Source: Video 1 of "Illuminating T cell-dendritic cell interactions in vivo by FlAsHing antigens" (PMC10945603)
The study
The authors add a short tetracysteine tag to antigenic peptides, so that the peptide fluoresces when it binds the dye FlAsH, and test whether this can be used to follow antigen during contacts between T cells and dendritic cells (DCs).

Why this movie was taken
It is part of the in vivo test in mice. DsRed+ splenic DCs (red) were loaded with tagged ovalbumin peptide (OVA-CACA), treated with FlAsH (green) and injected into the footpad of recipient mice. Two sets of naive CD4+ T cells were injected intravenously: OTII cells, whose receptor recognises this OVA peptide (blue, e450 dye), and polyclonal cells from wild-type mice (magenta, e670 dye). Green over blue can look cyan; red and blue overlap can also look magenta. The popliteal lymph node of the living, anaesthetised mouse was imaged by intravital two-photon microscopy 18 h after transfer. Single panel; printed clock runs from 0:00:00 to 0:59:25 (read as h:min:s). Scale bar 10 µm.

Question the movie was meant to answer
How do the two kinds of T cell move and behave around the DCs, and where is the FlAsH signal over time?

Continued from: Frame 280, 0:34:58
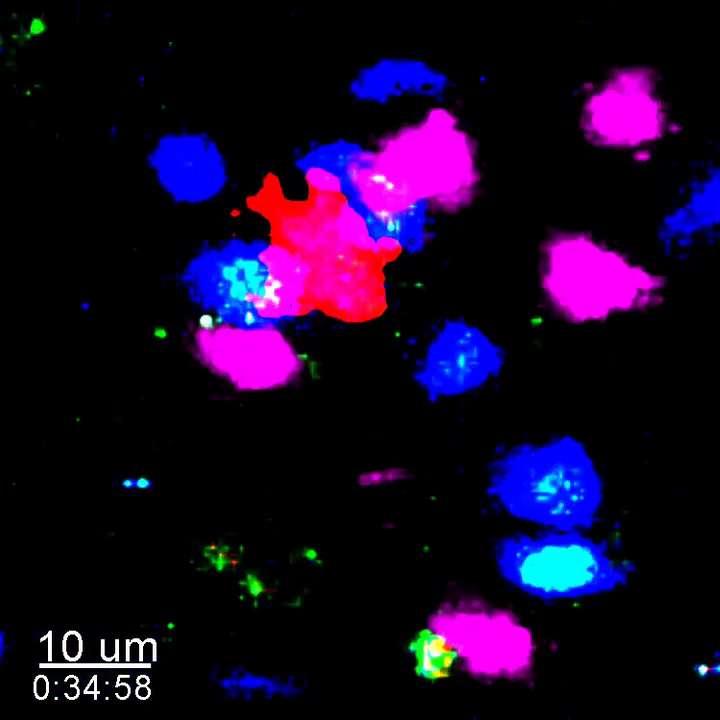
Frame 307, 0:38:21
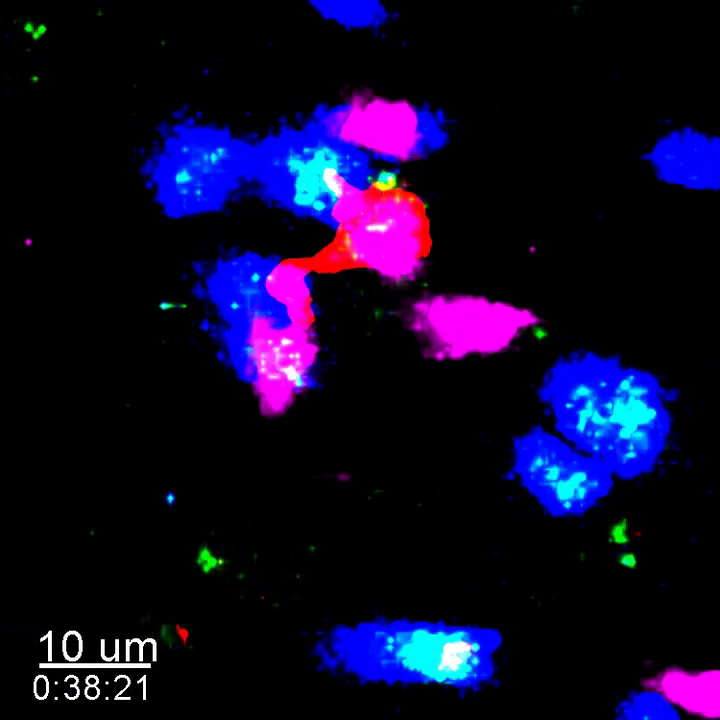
The DC now shifts its main antigen-bearing contact to a second OTII cell while an arm keeps hold of the first. The loaded OTII cell that reached its flank at 34:13 probably stays, because an OTII cell lies there as the DC curls around it, with intense FlAsH in the overlap by 36:29 and in the exposed T cell edge at 37:14. About three minutes of contact suggests arrest, but preloading and overlap prevent attributing this brightness to new transfer. FlAsH dims to puncta in the older partner, so adhesion there does not require a bright FlAsH patch.

By 38:21 the bright overlap is gone. An arm tip instead touches an upper FlAsH+ OTII cell, perhaps the wrapped cell sliding out, while a small polyclonal cell probably slips under the DC body. Another crawls onto the old partner; its puncta lie within that overlap.

Farther away, a polyclonal cell leaves the FlAsH+ DsRed+ fragment behind by 35:21; an already loaded OTII cell covers it at 38:21.

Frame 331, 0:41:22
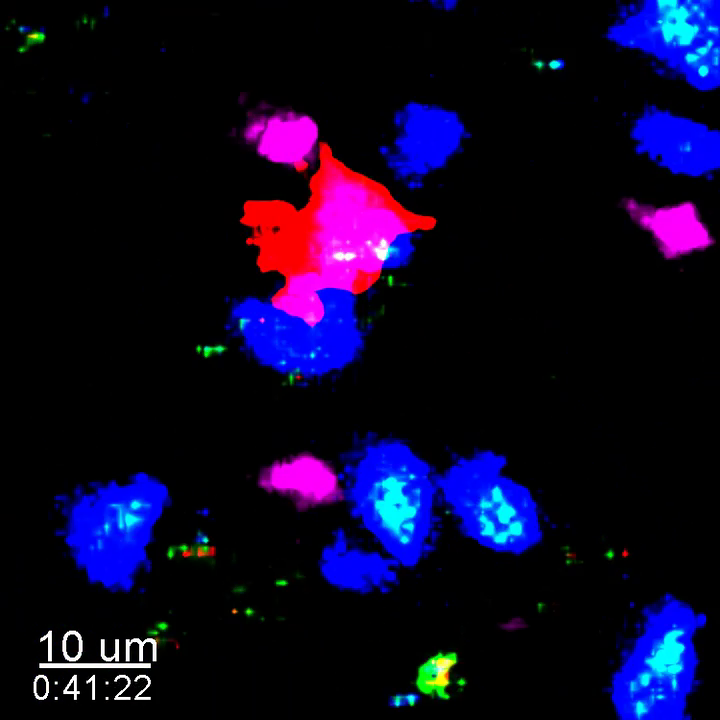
The DC releases one upper OTII contact but keeps its old partner, and probably draws another OTII cell beneath its body. The arm touching the upper FlAsH+ cell retracts by 39:07. An OTII cell still carrying FlAsH then crawls off, while e450 appears at the DC's edge with FlAsH inside their overlap. Two stacked cells parting would explain this. An OTII edge with FlAsH emerges on the opposite flank at 41:22, perhaps the same cell sliding through.

The tether to the old partner thickens, and by 41:22 the DC body sits almost against it, suggesting another contractile pull on a durable anchor. The partner's FlAsH is faint, while FlAsH in the DC's process from 39:52 to 40:37 suggests retained antigen.

The polyclonal cell over that partner loses its apparent puncta once clear, confirming overlap. Another abuts the DC's upper process for over a minute without evident FlAsH.

Farther away, the loaded OTII cell leaves the FlAsH+ DsRed+ fragment by 38:44, and a second OTII cell touches it briefly; the fragment stays behind.

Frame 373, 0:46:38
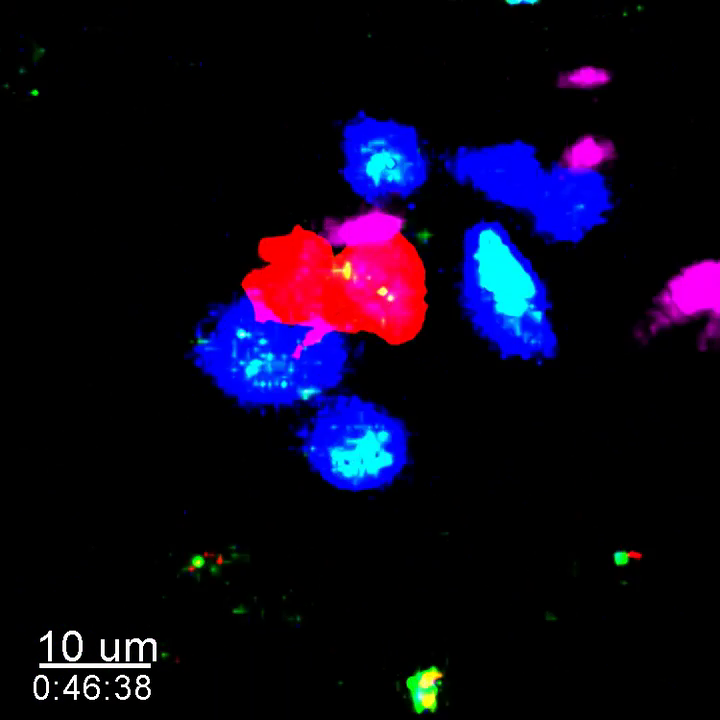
The DC briefly captures an OTII cell that appears to have arrived already loaded, without dropping its old partner. A FlAsH+ OTII cell crawls toward the DC from below by 42:07. It is probably the source of the intense FlAsH that appears at the DC-partner junction by 42:52 and moves to the DC's upper side by 44:00. There it slows to a few micrometres per 45 s while the DC wraps it, suggesting peptide recognition or physical confinement. By 46:38 the bright overlap is gone, a FlAsH+ OTII cell lies free above, and the DC keeps only puncta. The signal was therefore largely carried by the T cell; sudden antigen clustering is less likely. A second strongly FlAsH+ OTII cell nearby makes its identity uncertain.

The old partner stays joined by a thin process, with FlAsH puncta beyond DsRed. By 46:38 a polyclonal cell wedges between the DC and the upper OTII cell without evident FlAsH. Other polyclonal cells pass near the distant FlAsH+ DsRed+ fragment, which remains in place.

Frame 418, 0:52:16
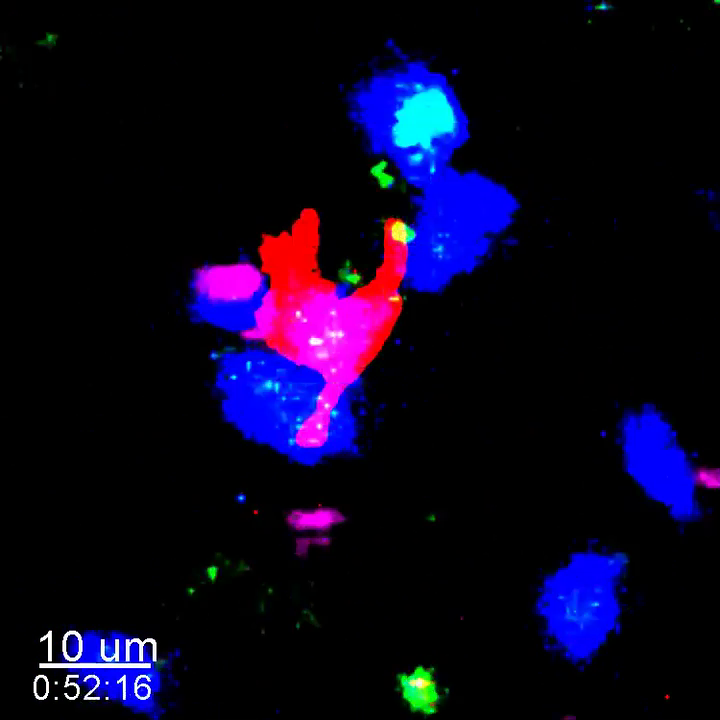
The DC meets two FlAsH+ OTII cells on opposite sides while keeping its anchor on the old partner. The loaded OTII cell waiting below reaches the DC-partner junction by 47:23; its FlAsH, about 17 µm², lies partly under the DC at 48:31 and fades by 49:38, probably because the cell turns or is covered. A different OTII cell slides down from above with only puncta at 48:08, and both signals are present together from 48:53 to 49:16. Beside the DC, the upper cell's visible FlAsH grows from about 6 µm² at 48:53 to 33 µm² at 51:08, and it has crawled clear, still bright, by 52:16. This could be loading, but it may be a previously loaded cell rotating into view.

The DC then branches. One arm keeps a FlAsH+ tip against an OTII cell with little internal FlAsH; this may be antigen presented at a fresh contact, or a FlAsH+ particle that has lain at this edge since 50:01. The opposite process stretches over the old partner and ends in a knob with FlAsH puncta, so adhesion there persists under pull.

The polyclonal cell wedged above slides down the DC and stays at its flank until about 50:23, roughly four minutes, so a contact this long does not by itself require recognition of the peptide. Another crosses the old partner, then sits beside the DC over an OTII cell. Neither shows clear FlAsH of its own.

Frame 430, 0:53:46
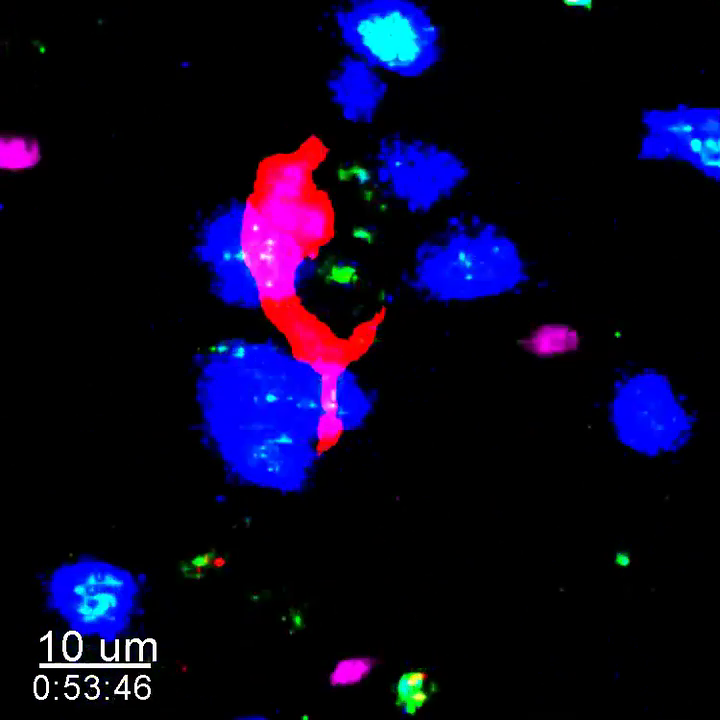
The DC swings its body onto the OTII cell at its left flank and lets go of the T cell on the other side, without releasing its old partner. By 53:01 the body has climbed over the flank cell, and FlAsH puncta in that overlap flare at 53:24, then dim within about 20 s. That is probably antigen shifting in depth rather than lasting synaptic build-up. The opposite arm loses its FlAsH tip by 52:39, trails its T cell until 53:01, then detaches and shortens. That T cell resolves into two OTII cells, so I was wrong to treat it as one; the cell last touched has FlAsH puncta, but may have arrived with them.

The old partner's tether thins almost to breaking at 53:24, yet its knob holds and FlAsH puncta remain in the T cell, consistent with strong adhesion. A polyclonal cell leaves the flank by 53:01, travelling roughly 20 µm in 90 s without evident FlAsH. The brightly loaded OTII cell also crawls farther off, keeping its FlAsH.

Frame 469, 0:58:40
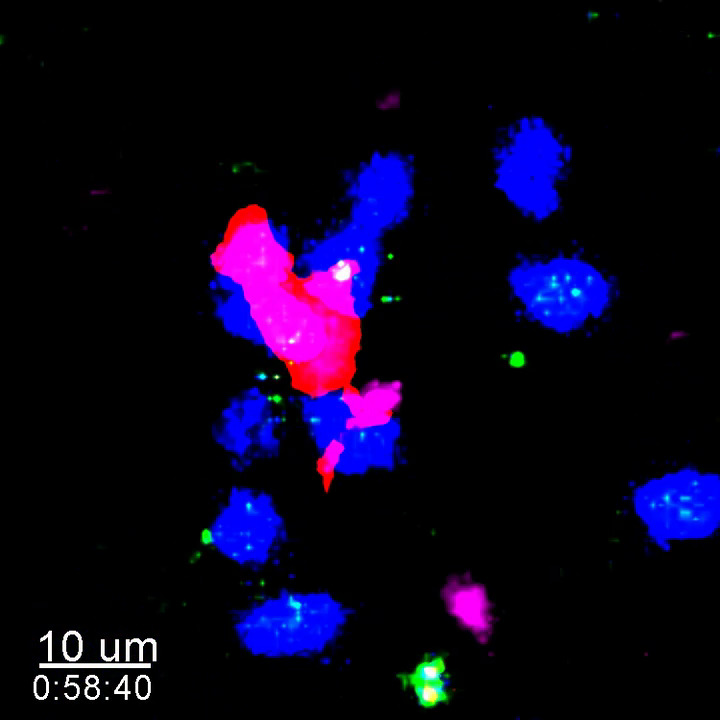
The DC again uses its long-held OTII contact as an anchor, first stretching from it and then hauling itself back. Its tether draws out to a thin strand roughly 10 µm long by 0:56:02, then the body drops onto the partner within 45 s, consistent with fast actomyosin contraction. The partner I treated as one cell was at least two stacked OTII cells: by 0:56:47 one slides out and departs, so the anchored cell's identity through earlier overlaps is uncertain.

By 0:58:40 a DsRed+ tip on the partner looks separated from the DC. This is possible trogocytosis, but a link may be hidden by depth or by a probable polyclonal cell at the junction.

A DC lobe now overlaps an upper OTII cell with intense FlAsH, exactly where FlAsH+ debris sat before, so covered or captured debris explains it better than new synaptic clustering. The flank OTII cell's FlAsH brightens once uncovered, then fades. A polyclonal cell touches the distant FlAsH+ DsRed+ fragment and leaves it behind.

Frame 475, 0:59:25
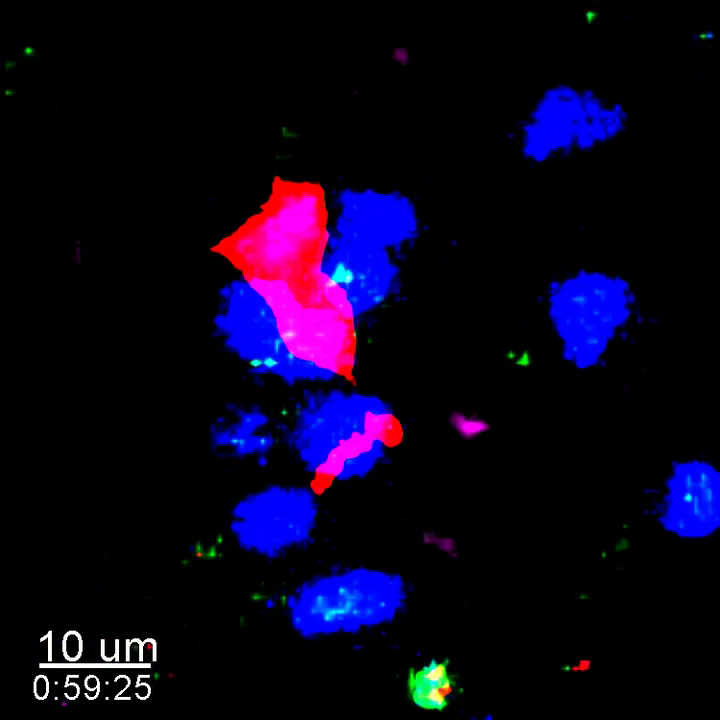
The DC pulls its body away from its long-held OTII partner and leaves a DsRed+ strand on it. At 0:59:02 a thin link still joins strand and DC, so the tip I called separated at 0:58:40 was probably still attached; by 0:59:25 a gap of about 3 µm has opened. Adhesion may have outlasted a stretched membrane tether, which would be trogocytosis. The gap appears only in this last scan, though, and a similar break at 0:02:38 had closed within 23 s, so a link outside the imaged depth is at least as likely. The strand carries no evident FlAsH.

The DC lobe over the upper OTII cell withdraws by 0:59:02. The intense FlAsH stays put at the OTII edge facing the DC, now without DsRed. It was therefore not held in the lobe; stationary debris still fits best, though antigen stuck to the T cell is possible.

The polyclonal cell at the junction slides off and travels about 8 µm in 45 s without evident FlAsH. As the movie ends, OTII cells still cluster at the DC and polyclonal cells keep passing.

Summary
In this lymph node, a DsRed+ DC presents peptide to crawling CD4+ T cells, and receptor specificity should decide which cells stay. The DC kept at least one OTII contact nearly throughout the hour, although stacked OTII cells make the partner's identity uncertain. It repeatedly stretched away and hauled itself back (0:03:46–0:07:54, 0:29:42–0:34:58, 0:56:02–0:56:47), as expected if adhesion anchors actomyosin contraction. FlAsH over the DC rose and fell with OTII overlap, with peaks at 0:00:00, 0:15:25, 0:36:29–0:37:36 and 0:43:15, and also lay inside OTII outlines beyond DsRed.

Other OTII cells made contacts lasting minutes and left. One tracked cell scanned, left and returned (0:17:40–0:28:35); another that arrived bright produced the 0:43:15 peak. Polyclonal cells kept passing, even wedging between the DC and its partner (0:31:13–0:31:58), and one stayed on the DC for about four minutes (0:46:38–0:50:23), without evident FlAsH of their own. At 0:59:25 the DC pulled off, leaving a DsRed+ strand on an OTII cell. Several OTII cells remained clustered around it.

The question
The movie answers this partly. On behaviour, OTII cells gather at the DC, some for many minutes, and others scan and leave; polyclonal cells touch for up to a few minutes and move on (0:31:13–0:34:58, 0:39:07–0:41:22, 0:46:38–0:50:23). This fits a similar experiment in which OTII but not polyclonal CD4+ cells formed stable conjugates with peptide-loaded DCs (PMC6682365). On FlAsH, the contrast is sharp: 44% of 372 free OTII outlines, counted scan by scan, had FlAsH over more than 5% of their area, against 1 of 56 polyclonal outlines, and that one abutted a FlAsH+ fragment. FlAsH therefore goes with the specific T cells. No loading event is unambiguous: many cells arrived loaded, overlap mimics uptake, and one tracked cell's FlAsH dropped to nothing and came back (0:22:11–0:25:57). One DC in projection cannot give rates.

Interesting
Tether and strand. The DC may use T cell adhesion as a mechanical anchor, and the final strand may be trogocytosis. I am confident of the stretch–recoil cycles, but not of detachment: a similar gap at 0:02:38 closed by the next scan, and the strand carries no evident FlAsH. Myosin II inhibition in DCs, MHC class II blockade and thin-section volume imaging would test this.

FlAsH seen over the DC may largely be in T cells. It does not fade steadily: it falls from about 40 µm² to zero by 0:02:38, returns to 41 µm² at 0:15:25, and reaches 56 µm² at 0:43:15 as a loaded OTII cell crosses, then drops to about 3 µm² once that cell is out. Little is left over the DC between such overlaps. I am fairly confident of the pattern, less of the cause. Depth-resolved FlAsH inside a DC surface, with and without OTII cells, would separate the two.

Loaded cells return to scanning. FlAsH+ OTII cells stay motile and revisit the DC, perhaps integrating signals over serial contacts. One beside the DC brightened from about 6 to 33 µm² (0:48:53–0:51:08), which could be loading or rotation. I am fairly confident of the motility, less of the loading. Photoconvertible OTII cells with a calcium or Nur77 reporter would show whether repeat contacts add signal.

